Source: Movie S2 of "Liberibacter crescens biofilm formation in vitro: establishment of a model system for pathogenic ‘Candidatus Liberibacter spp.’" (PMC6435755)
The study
The authors grow L. crescens, the only cultured species of its genus, as a stand-in for uncultured plant-pathogenic relatives carried by psyllid insects. They study how culture medium and flow affect its growth, surface attachment and cell-cell association.

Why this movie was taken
It records bacteria in a microfluidic chamber made of PDMS and glass, filled with bBM7 + 0.75 mβc (a serum-free medium with 0.75 g/l methyl-β-cyclodextrin) and inoculated with bacteria in the same medium. These chambers have a main channel, through which medium is pumped at 0.25 µl/min, and lateral inlets without imposed flow; the frames do not label which is which. The movie is in real time, in two consecutive parts: first a greyscale transmitted-light view, then fluorescence (370 nm excitation) with calcofluor white, a polysaccharide stain, in blue. Scale bar 50 µm. Culture age and whether the strain is wild-type BT-1 or its GFP-marked derivative are not stated for this movie.

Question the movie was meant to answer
How are the bacteria arranged in this part of the chamber, does any material move, and where is calcofluor white signal found?

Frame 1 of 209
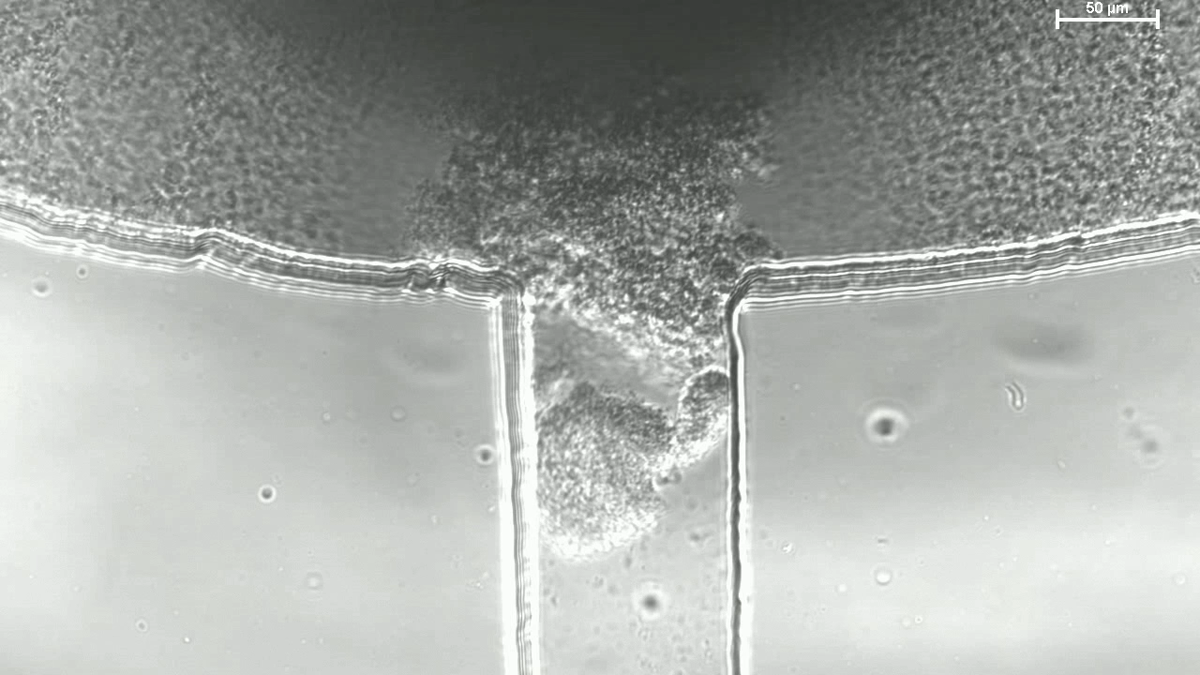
Liberibacter crescens, a small rod-shaped alphaproteobacterium, is growing here as a surface-associated, clustered population in a PDMS-glass chamber. In its medium, methyl-β-cyclodextrin replaces serum, probably by managing lipids the cells need or must be shielded from. In bacteria generally, cells that attach and divide in place can build cohesive aggregates held by surface adhesins and secreted polymers, while flow brings nutrients and shears loose cells away. The movie tests whether this material holds together or moves, and then whether calcofluor white, which binds β-linked glucans such as cellulose, marks polysaccharide in it.

The bacteria are already abundant and unevenly distributed. A granular layer covers much of the wide compartment, and a dense mass fills the mouth of the roughly 100 µm wide channel. Just inside, a rounded aggregate lies against one wall and a smaller lobe against the other, nearly bridging the passage, while the medium beyond holds only scattered particles. Their sharp, rounded outlines suggest cohesion rather than loose settling, although growth in place and trapping of drifting clumps could both produce them. Fainter, smeared material lies between the mass and the aggregates; it could be thinner, out of focus or moving. One frame cannot show motion, and transmitted light cannot identify a matrix.

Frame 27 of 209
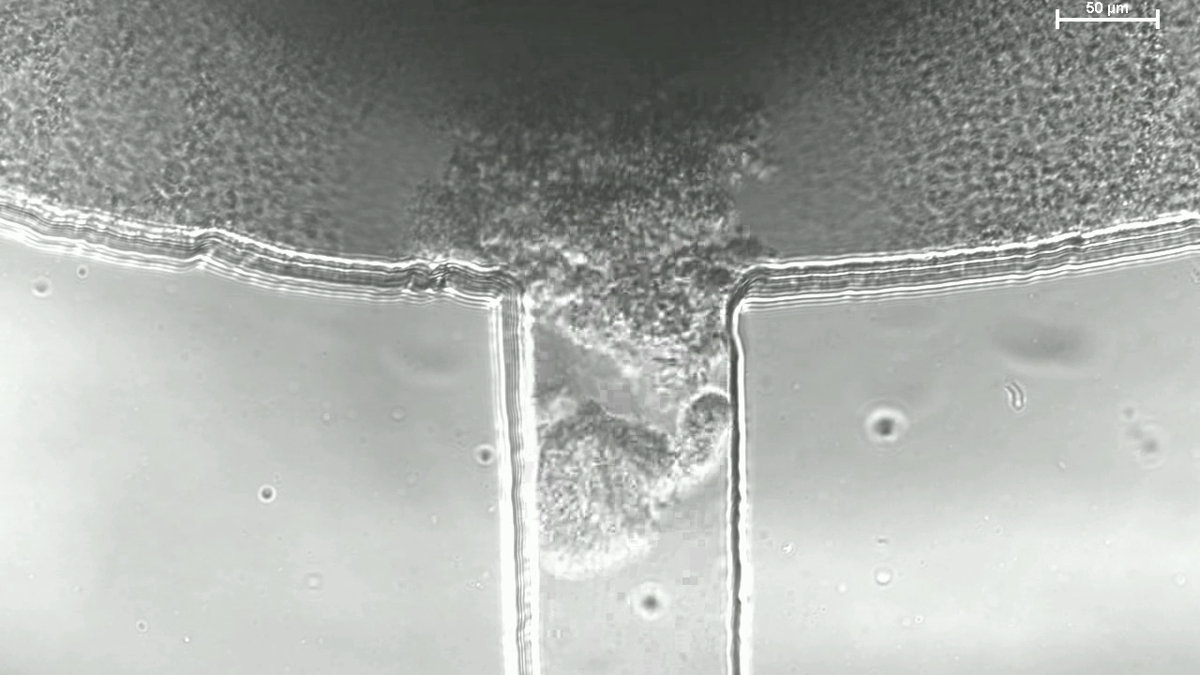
The aggregates in the channel are being carried to and fro as coherent bodies, so their cells are bound firmly to one another but only loosely, or elastically, to the walls. The larger aggregate and the smaller lobe first shift 6-10 µm together toward the wide compartment, then reverse and end about 10 µm deeper in the channel than where they began. They keep their rounded outlines and their bridge throughout, which strengthens the case for cohesion.

The mouth mass moves in step, by up to 10 µm at its inner edge but only about 4 µm in its outer part, while its fringe over the channel corner and the granular layer stay put, so anchorage probably strengthens outward. Small particles in the medium beyond the plug reverse with it, so the fluid itself is moving. The channel walls do not move, which rules out stage drift. Growth is far too slow, and although L. crescens can swim and twitch (PMC8513845), a shared reversal of cells and fluid points to pressure or flow fluctuations. Adhesins or matrix polymers probably transmit that force between cells, but this view cannot identify them.

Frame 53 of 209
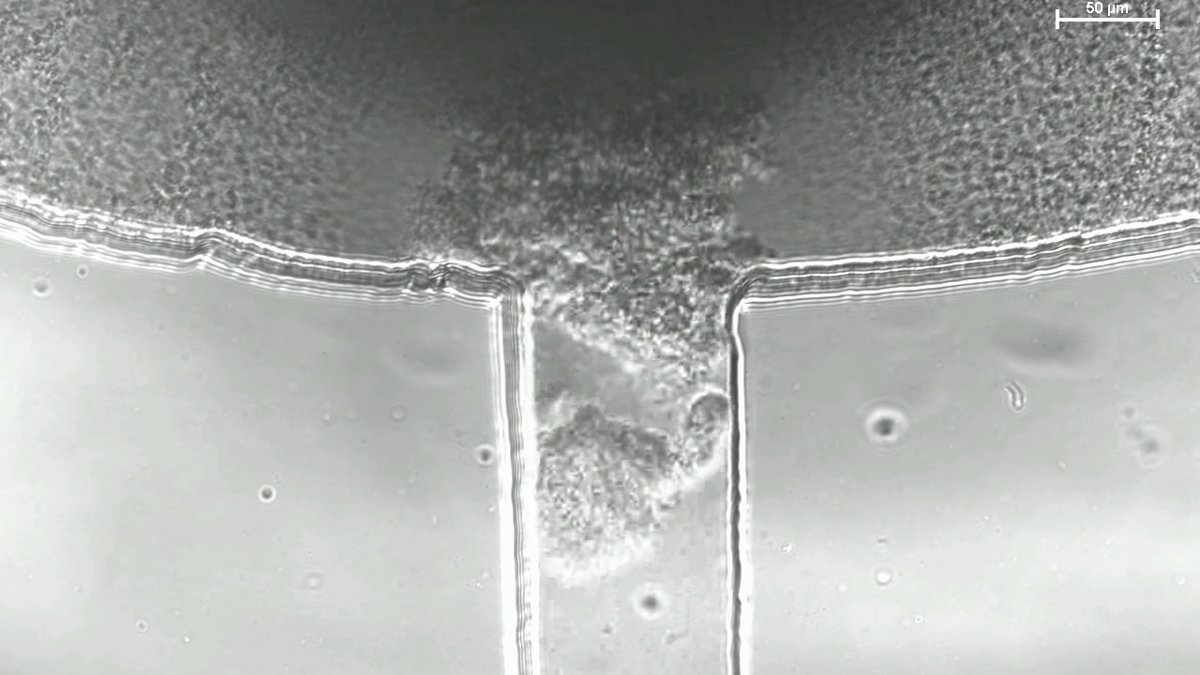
The aggregates keep rocking, and again they do so together. Both ease back about 4-5 µm toward the wide compartment, then are carried 10 µm deeper into the channel, and recoil by 3-4 µm before slowing. The strand of cells joining them stays intact, and neither body breaks apart or visibly sheds clumps, so cell-cell cohesion still outlasts the forces acting here.

The lobe follows every turn of the larger body with almost the same amplitude, so neither is clearly the better anchored, although the lobe ends close to where it began. The mouth mass moves in phase too, by less toward its outer part. Particles beyond the plug drift about 20 µm deeper, more than the aggregates do, so the medium is moving inward while the plug is partly held back, as expected of a soft, tethered body that lets some fluid past. A faster stream along the channel's midline could account for part of that difference. The layer in the wide compartment remains in place. Whether polymer contributes to this cohesion cannot be judged from transmitted light.

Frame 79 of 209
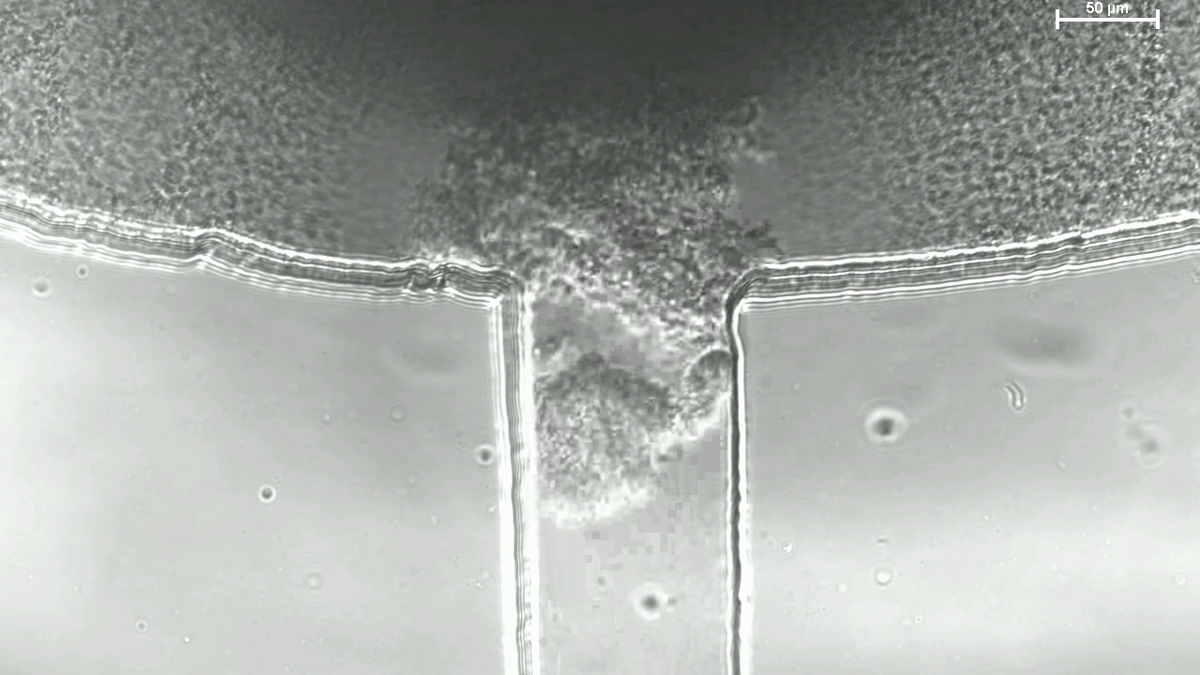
The aggregates swing back toward the wide compartment as one connected assembly, in their largest excursion so far. They barely move at first, then travel about 25 µm, mostly in one push, and nearly stop, more than undoing their earlier inward shift. The lobe slides about 22 µm along its wall, slightly less than the larger body.

The connecting strand survives. The mouth mass yields too: its inner part retreats nearly 20 µm, its outer part moves 10 µm or more, and some cells bulge past one corner into the wide compartment. The aggregates move farther than the mass's edge, so the gap between them narrows and the lobe is pressed nearer the mass. Displacement therefore fades gradually outward, which fits force passing through a soft, cohesive material. Particles in the medium behind the aggregates travel the same way by a similar distance, so fluid and plug are pushed together from the channel side. The granular layer stays in place, so displacement is concentrated in the material plugging the passage and its mouth.

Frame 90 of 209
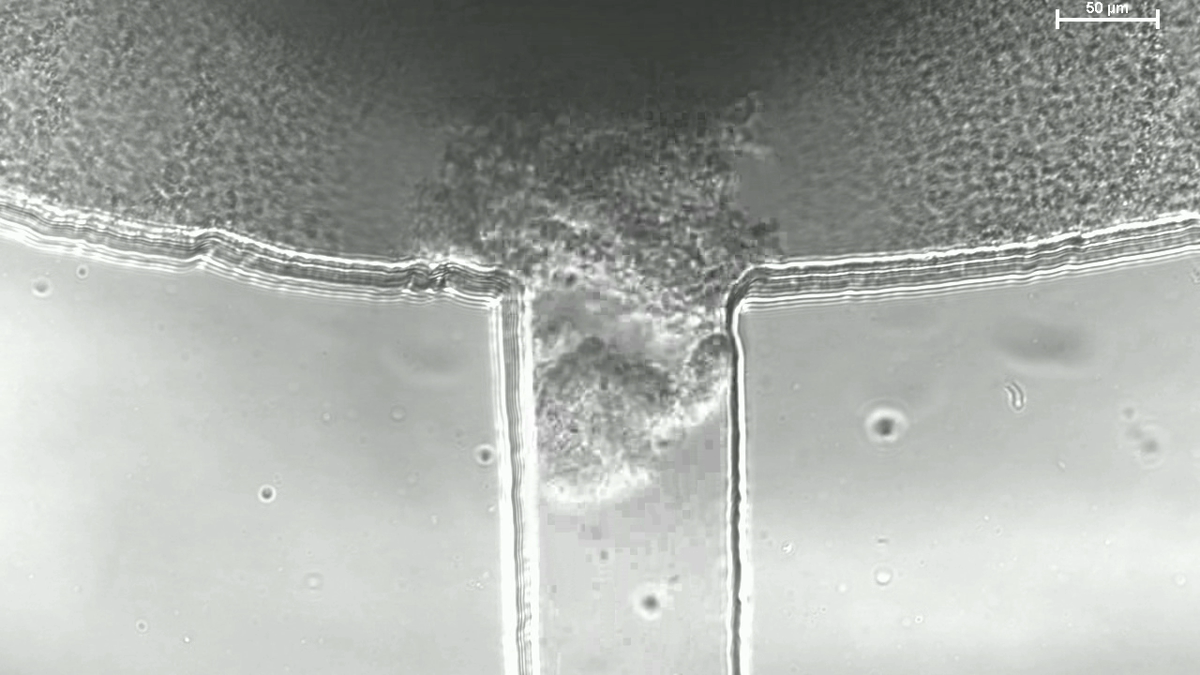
The connected aggregates are pushed still farther toward the wide compartment, so the previous displacement was not the end of that excursion. They hardly move at first, then advance in a short step and stop, for a total of about 8 µm. The lobe slides along its wall by about 7 µm, and the strand stays intact.

The larger body's leading and deep edges advance almost equally, so it moves as one piece without measurable compression. The mouth mass moves with it: its inner edge retreats by about 6 µm and the central outer part by about 5 µm, while the granular layer stays still. Cells in the plug are therefore probably passing force to one another well out into the mouth. Particles in the medium behind move the same way by a similar distance, so this stop-and-go motion fits repeated pressure or flow pulses, with wall adhesion that slips intermittently as a possible addition. No clump visibly detaches, but the view cannot separate adhesins, matrix and simple crowding as sources of cohesion.

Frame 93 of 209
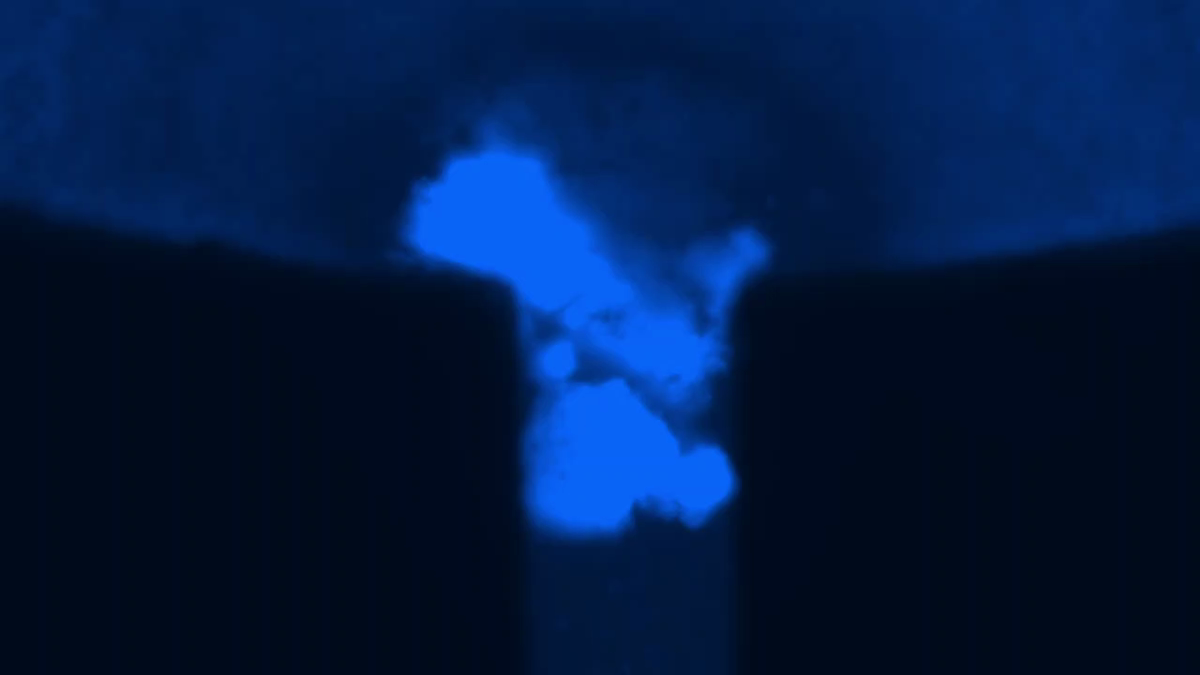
The cohesive material plugging the channel is rich in calcofluor-binding sites, consistent with β-linked polysaccharide holding its cells together. The movie has now switched to fluorescence, and the large aggregate and its attached lobe stain intensely, as do a clump at one corner of the mouth, a band crossing the entrance and a small tuft at the other corner. The granular layer gives only a weak glow, yet about twice that of the cell-poor medium deeper in the channel and of the cell-poor zone around the mouth, so some dye probably sits on or among its cells in addition to unbound dye; chamber depth and uneven illumination could also contribute.

The mouth mass is not uniform, as I had treated it: much of its outer part, crowded with cells in transmitted light, stains weakly. Crowding alone therefore does not explain the signal; polymer amount, thickness or dye access probably differ. Saturation hides differences within the brightest bodies, and staining does not prove that the polymer provides the cohesion.

The aggregates sit deeper in the channel than before, but the unknown gap between the two recordings prevents reading this as one movement.

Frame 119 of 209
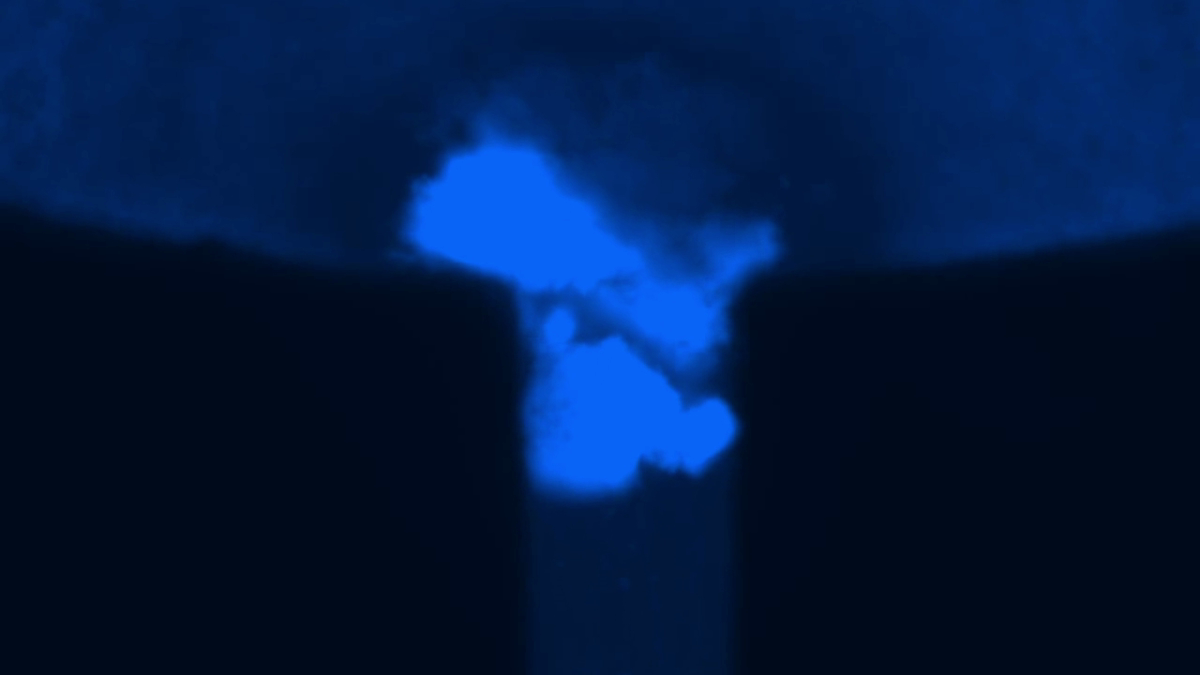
The stained material moves as part of the cohesive plug, so the calcofluor-binding polymer travels with the aggregates rather than coating the wall or lying free in the medium. The plug stays almost still at first, takes a quick step toward the wide compartment, then creeps on and nearly stops. The larger body covers about 20 µm. This repeats the stop-and-go pattern of the transmitted-light view. Particles in the medium beyond move the same way, by about 30 µm, so the channel's fluid is being pushed outward too.

The lobe travels slightly farther than the larger body, about 22 µm, so the assembly tilts, but their stained bridge holds. Neither partner is therefore consistently the better anchored; wall friction probably varies along their path. The small neighbouring clump and the entrance band follow almost as far, about 18 µm, and the corner clump's inner edge by about 13 µm, while its outer part hardly moves. Dark clefts in the entrance band close up and the small clump lengthens. The stained network therefore compresses gradually against firm anchorage at the outer corner. Polymer probably carries this load, though adhesins could share it.

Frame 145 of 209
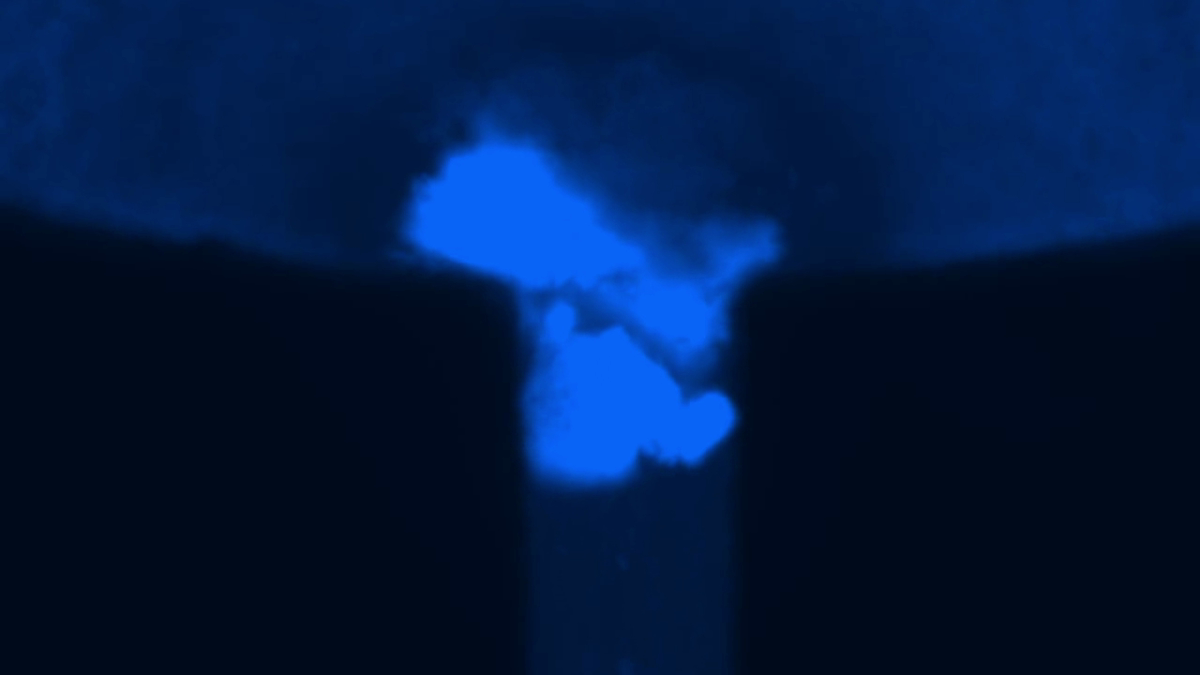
The polymer-rich plug rocks back and forth through a few micrometres, as a soft body would between a fluctuating pressure and the compressed, better-anchored material ahead of it. The aggregates first creep about 4 µm toward the wide compartment, slip back to about where they began, then advance again to finish roughly 5 µm farther along. Stick-slip under a steady one-way push cannot by itself explain this retreat. Particles in the medium beyond reverse in step and travel about twice as far as the plug, so a reversing flow is more likely than recoil of the compressed material alone.

The larger body and its lobe now move almost equally and their stained bridge holds, so the assembly shifts with little further tilting. The small clump follows both the retreat and the second advance but ends up having moved slightly less, so it is pressed closer to the larger body. The entrance band yields slightly, while the corner clump's outer part stays put. No stained fragments visibly detach, consistent with a cohesive matrix, though adhesins could share the load.

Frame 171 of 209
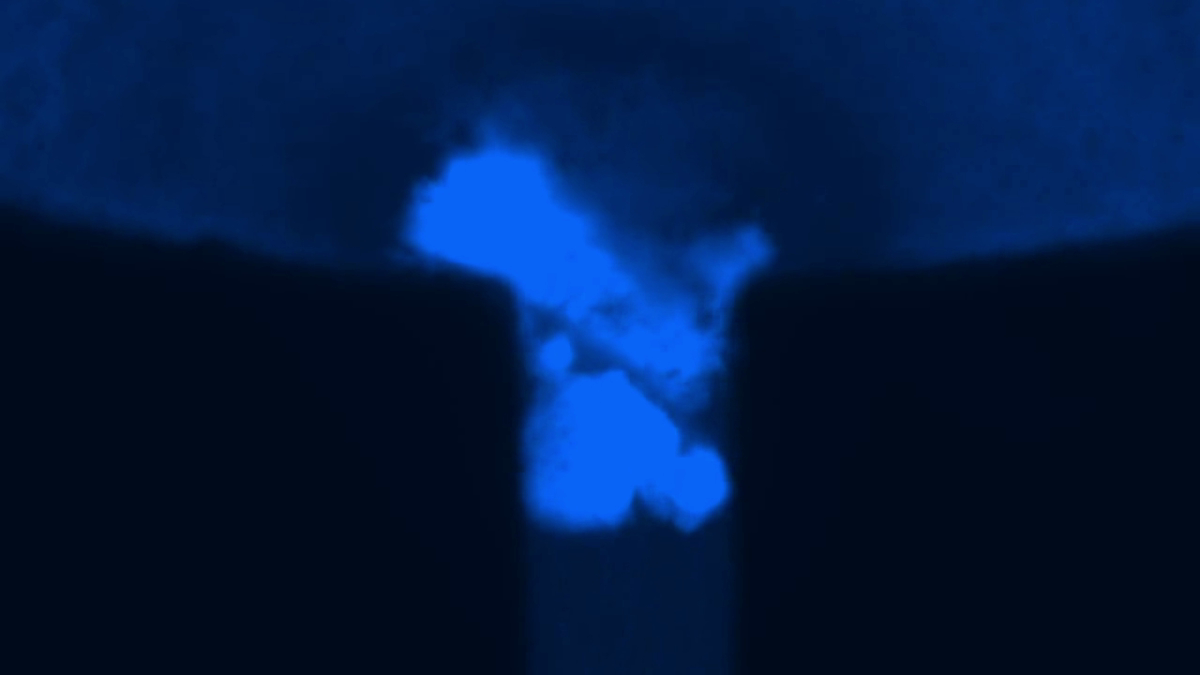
The polymer-rich plug reverses and moves deeper into the channel, taking the stained entrance band with it. After a brief pause, the aggregates take a quick step inward, slow and nearly stop, then step again. The larger body travels about 20 µm and the lobe nearer 25-30 µm, undoing its earlier tilt, so their intact stained bridge acts like a flexible hinge. The small clump follows less far and becomes rounder, consistent with release from compression.

The band moves almost as far as the larger body. It stretches and becomes patchier with weakly stained gaps, while the corner clump's inner edge is drawn into the channel and its outer part barely moves. Tension is therefore probably passing through a soft network tethered at the mouth, with calcofluor-binding polymer a likely contributor. Particles beyond the plug are carried inward at the same time, so reversed pressure or flow is the likely driver; elastic recoil alone would less easily explain the stretching.

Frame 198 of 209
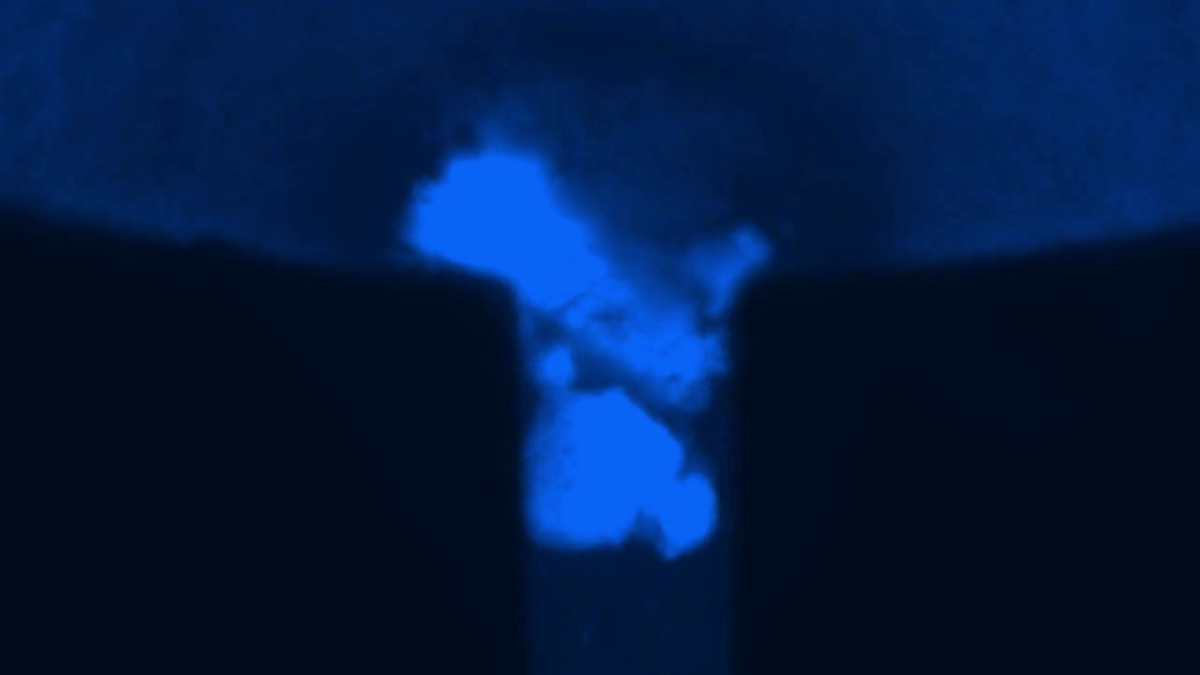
The polymer-rich plug takes one more quick step deeper into the channel and is then held there, rocking by only 1-2 µm, as a soft body would at the end of its tether. The larger body moves about 10 µm and gives back 1-2 µm. The lobe first swings about 25 µm inward, then rocks and returns several micrometres, so its bridge again works as an elastic hinge. While the plug is held, a particle in the medium beyond drifts a further 20 µm or so inward before slowing, so fluid is probably leaking past the plug; the plug's slight recoil comes as that drift fades.

The lobe also lengthens and rotates off its wall, opening a gap of about 10 µm. It is therefore held mainly by its bridge to the larger body, with little wall adhesion left there, at least in this plane.

The entrance band and small clump follow less far, and a thin weakly stained cleft widens and lengthens between the band and the corner clump, whose outer part stays anchored. A shorter cleft was visible there when the plug last lay this deep, and it closed under compression, so this is more likely a fold or weak junction that opens under tension than a fresh tear. The bridge survives and no stained clump breaks free, consistent with a cohesive matrix.

